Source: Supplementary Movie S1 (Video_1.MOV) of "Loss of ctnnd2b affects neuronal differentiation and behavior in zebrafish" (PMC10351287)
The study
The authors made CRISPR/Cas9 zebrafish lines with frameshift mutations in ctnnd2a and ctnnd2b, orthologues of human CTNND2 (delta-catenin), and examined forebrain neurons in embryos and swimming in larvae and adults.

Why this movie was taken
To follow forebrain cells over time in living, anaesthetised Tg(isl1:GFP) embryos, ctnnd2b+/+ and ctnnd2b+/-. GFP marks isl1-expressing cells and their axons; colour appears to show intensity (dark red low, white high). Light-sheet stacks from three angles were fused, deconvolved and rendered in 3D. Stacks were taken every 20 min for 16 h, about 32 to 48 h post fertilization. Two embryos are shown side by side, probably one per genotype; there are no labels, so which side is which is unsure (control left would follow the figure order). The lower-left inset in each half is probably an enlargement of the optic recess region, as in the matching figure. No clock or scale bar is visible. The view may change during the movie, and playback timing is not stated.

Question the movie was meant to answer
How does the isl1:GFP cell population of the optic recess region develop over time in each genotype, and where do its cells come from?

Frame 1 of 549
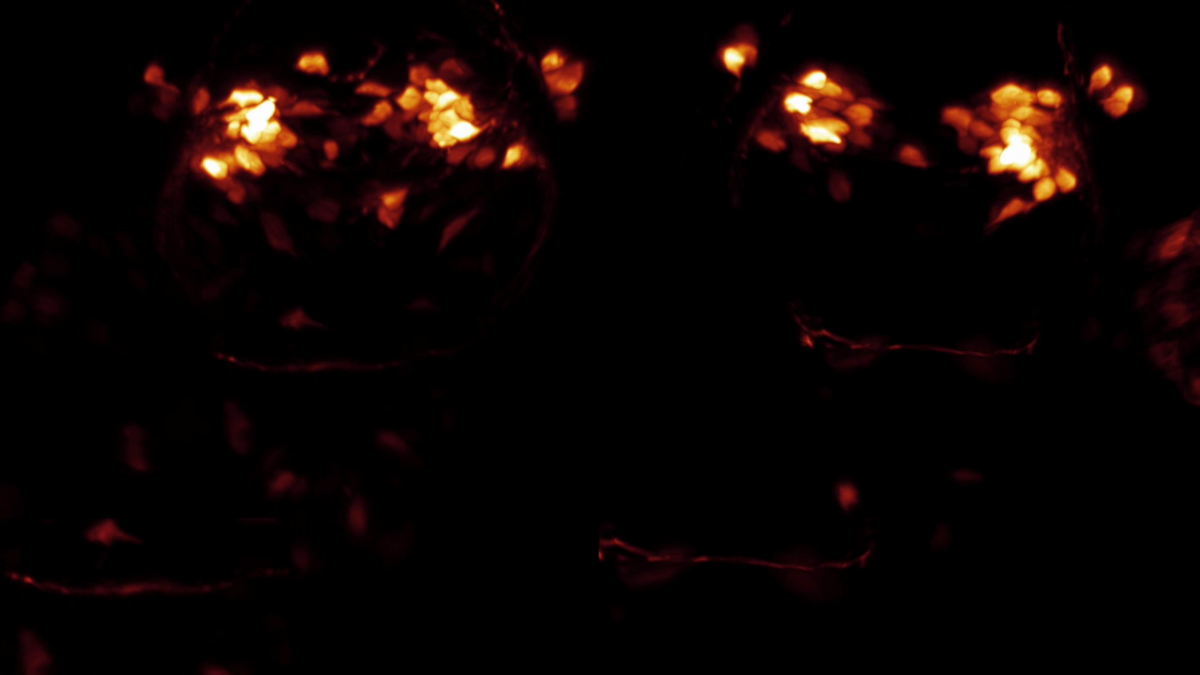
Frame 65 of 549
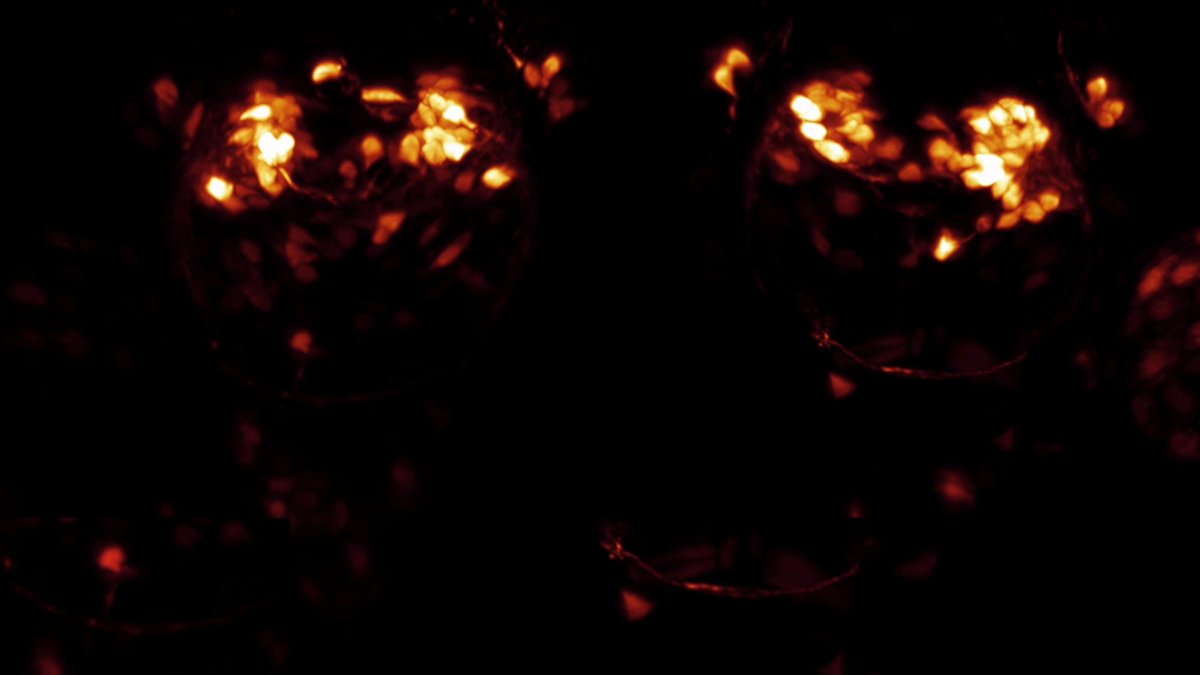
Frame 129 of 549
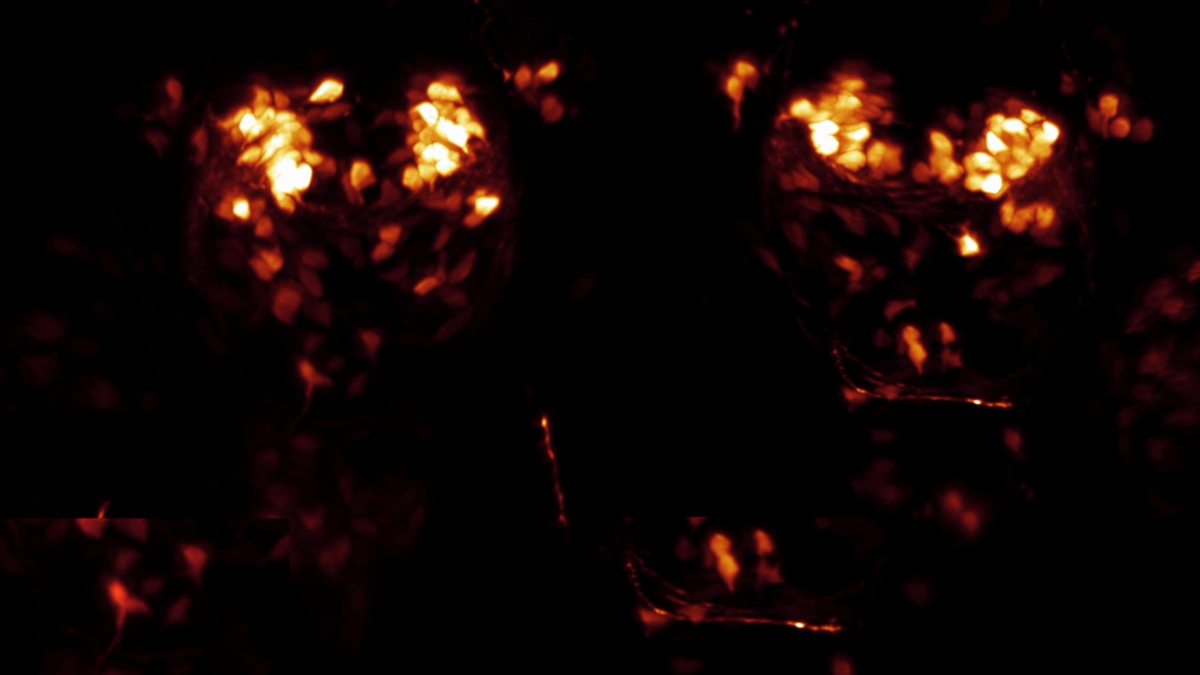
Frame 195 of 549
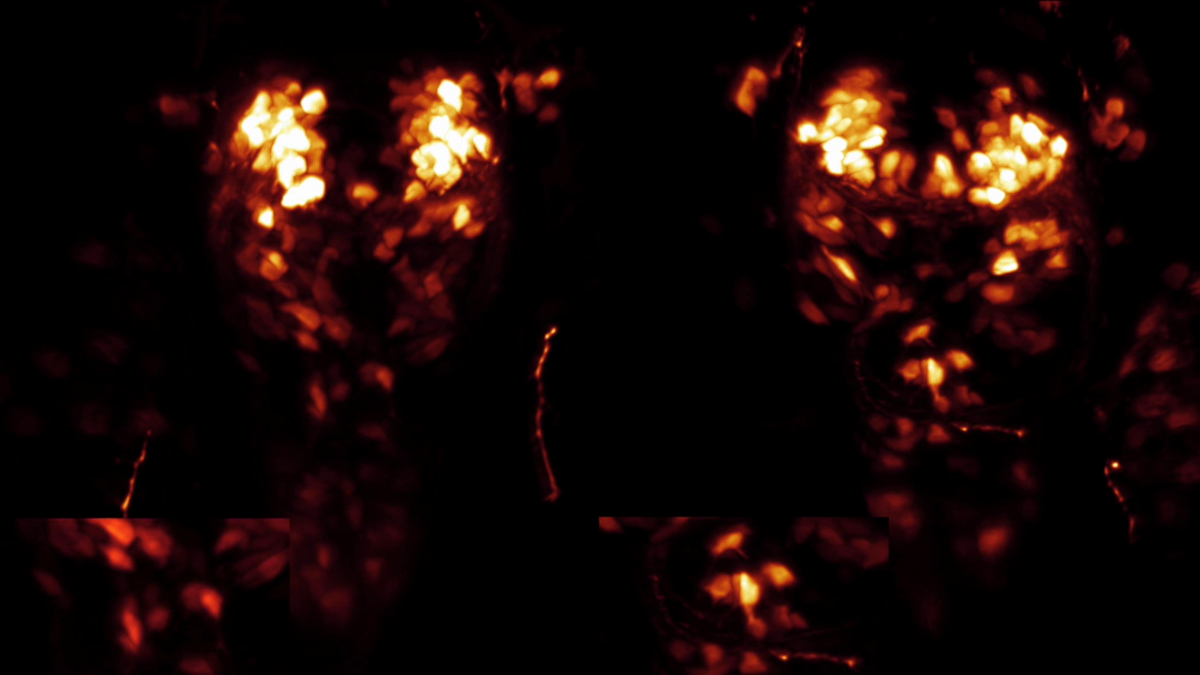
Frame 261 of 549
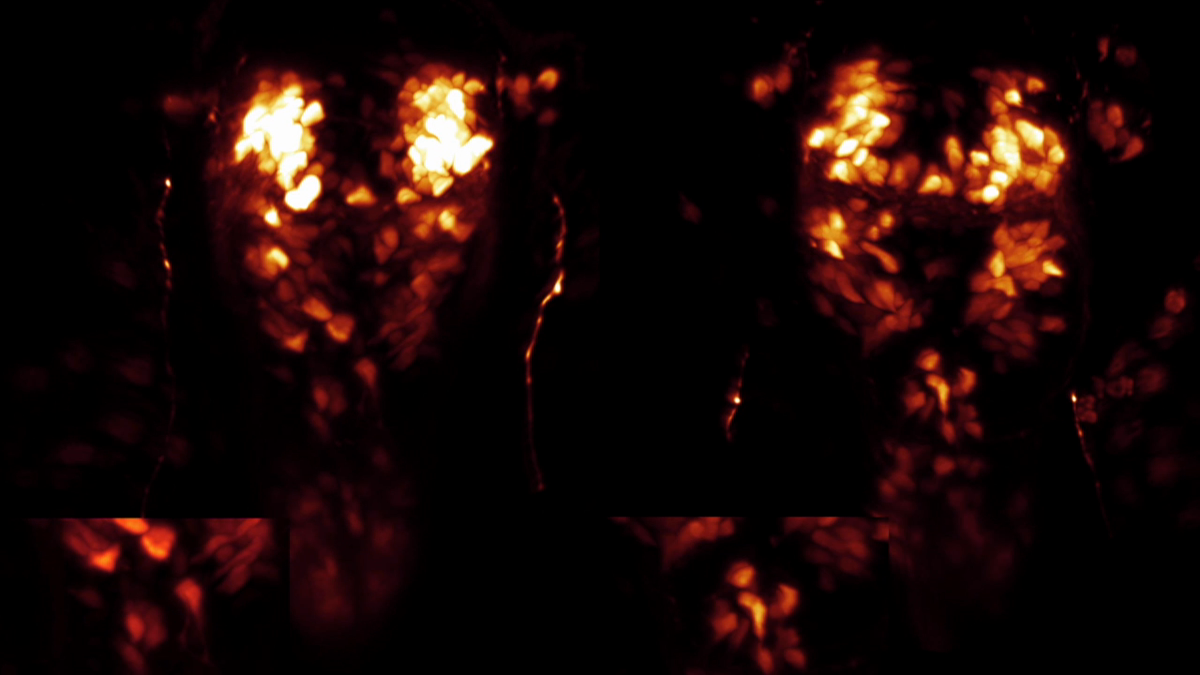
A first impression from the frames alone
Both forebrains narrow from side to side as the optic recess group forms, so flank neurons may be carried toward the midline by the tissue. In both embryos the faint outline around the isl1 neurons narrows by roughly a quarter by eye between the first frames and about frame 258. In the right embryo, the distance from the telencephalic clusters down to the postoptic bundle also grows through about frame 201. The notes asked only whether cells migrate in or switch on isl1 in place. Bulk narrowing is a third possibility: flank neurons could approach the midline without crawling. Tilt about the left-right axis could lengthen the dorsoventral distance but should not narrow both sides by itself. A shift in the visible depth level could still contribute.

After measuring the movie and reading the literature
Ventral forebrain narrows; carriage of neurons remains untested
In both filmed zebrafish embryos the axon outline of the ventral forebrain becomes roughly a quarter narrower between about 32 and 48 hours, and about seven in ten tracked flank neurons move toward the midline at a similar rate, but whether the tissue carries them could not be tested.

The deciding test cannot be run: without unlabelled neighbours or registered 3D stacks, carriage by tissue cannot be separated from matched crawling. What follows is one embryo per genotype.

The ventral forebrain outline does become slimmer, in 2 of 2 embryos. With a fixed view, the axon arc fell to 0.75 of its starting width by about frame 258 on the left (wild type) and to 0.83-0.90 on the right (heterozygote), ending at 0.72-0.75 and 0.77-0.81. In the left embryo placode cells came only about 6% closer and cells did not shrink vertically, so zoom is not the cause. The right embryo is weaker: in raw pixels 16/18 left-side flank cells moved inward but 8/16 right-side ones, and its placodes also converged, so tilt or drift contributes. Vertical lengthening was only read from a kymograph.

Do flank neurons follow? The tracker returned imposed shrinkage correctly, including zero. In the flank zone 38 of 54 cells moved inward relative to the midline (13/20 left, 25/34 right), and 30 of 54 moved further than the outline predicts. The difference from passive was not significant (p=0.55, 0.42). Slopes agree with the outline within wide intervals, but lose significance late in the series. Telencephalic cells converged less than predicted (p=0.006, 0.041), so shrinkage is regional, although an intensity-based separation of the two clusters did fall. Further ventral, slopes exceed the outline's, which could be stronger local narrowing or active movement.

The heterozygote's midline cells are mostly a different matter. Of 10 tracks ending in the core, 7 began within 25 px of the midline; 3 came in from 44-66 px, further than narrowing explains. Of 6 first seen very dim, 4 began within 25 px (images). This favours the authors' local onset for most of the cells counted, but not all, and says nothing about where they were before GFP.

The source paper's Fig 3 shows the narrowing without comment; its other figures of the ORR are fixed tissue, and Image_1 and Image_2 are genotyping. PMC5390081 already infers from fixed stages that the ventral optic recess narrows. What remains new is a live measurement in two embryos. The halves advance at about 39 and 58 stacks, so genotype rates cannot be compared. The practical point is modest: correct inward tracks here for tissue narrowing before calling them migration.

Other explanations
1. View, zoom or tilt as the main cause (left 0.12, right 0.25). For: right-embryo asymmetry (16/18 against 8/16 inward in raw pixels) and its converging placodes. Against: fixed view, unchanged cell height, left placodes only about 6% closer, left embryo inward in raw pixels on both sides, 7/10 and 7/10.
2. Only the axon tract tightens (0.15). For: the outline is a tract. Against: 38/54 cell bodies in the flank zone move inward.
3. Active inward movement of some flank or core cells (0.35). For: the y310-430 zone has steeper slopes than the outline (L -0.039, R -0.012 per stack); 3/10 core tracks travel in from 44-66 px, further than narrowing predicts. Against: flank-zone excess over passive is not significant (p=0.55, 0.42), nor is the y310-430 paired excess (p=0.125 with n=5; p=0.305 with n=22). Ventral tissue may itself narrow more than the arc measured above it.
4. New GFP onset alone (flanks 0.1; right-embryo core 0.7). For the core: 4 of 6 initially dim tracks begin within 25 px (images). Against for flanks: single-cell tracks move.

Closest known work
Nearest: PMC5390081 (passages and Results opened). Fixed zebrafish at 24, 30 and 48 hpf; infers from fixed stages (24 against 30 hpf in that passage) that 'over time, the ventral part of the optic recess tends to narrow, while the dorsal part widens'. Same: region, direction, regional difference. Differs: ventricle lumen, fixed tissue, no isl1 cells or tracks. Left as new: a live measurement of the axon-arc width and of GFP cell movement in two embryos.
PMC11520958 (passages): ORR continuous with retina/optic stalk; no narrowing measured in passages read.
PMC3520737 (passages): telencephalon eversion; little mediolateral reorganisation of its ventricular surface in days 2-5, later than this movie.
PMC8123821 (passages): forebrain commissures at 35 and 45 hpf; no width change in passages read.
PMC10351287 (source, opened): local specification argued without measuring tissue motion.

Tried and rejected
Carriage as main source of the right-embryo core: rejected (7/10 tracks begin within 25 px), though 3/10 travel in. My earlier statement that core cells hardly move sideways was too broad and is withdrawn. Uniform zoom rejected. Telencephalic intensity-centroid separation fell (L 199 -> 166, R 207 -> 147 px), which goes against telencephalic stability; it is biased by saturation and new medial cells, and tracks disagree, but it is reported. Late in the series (last 40%) the flank slopes are not significant (L p=0.19, R p=0.45). Automatic bundle row failed. Genotype comparison of rates rejected: one embryo each, unequal stack rates. Searches found no live ORR-width measurement.

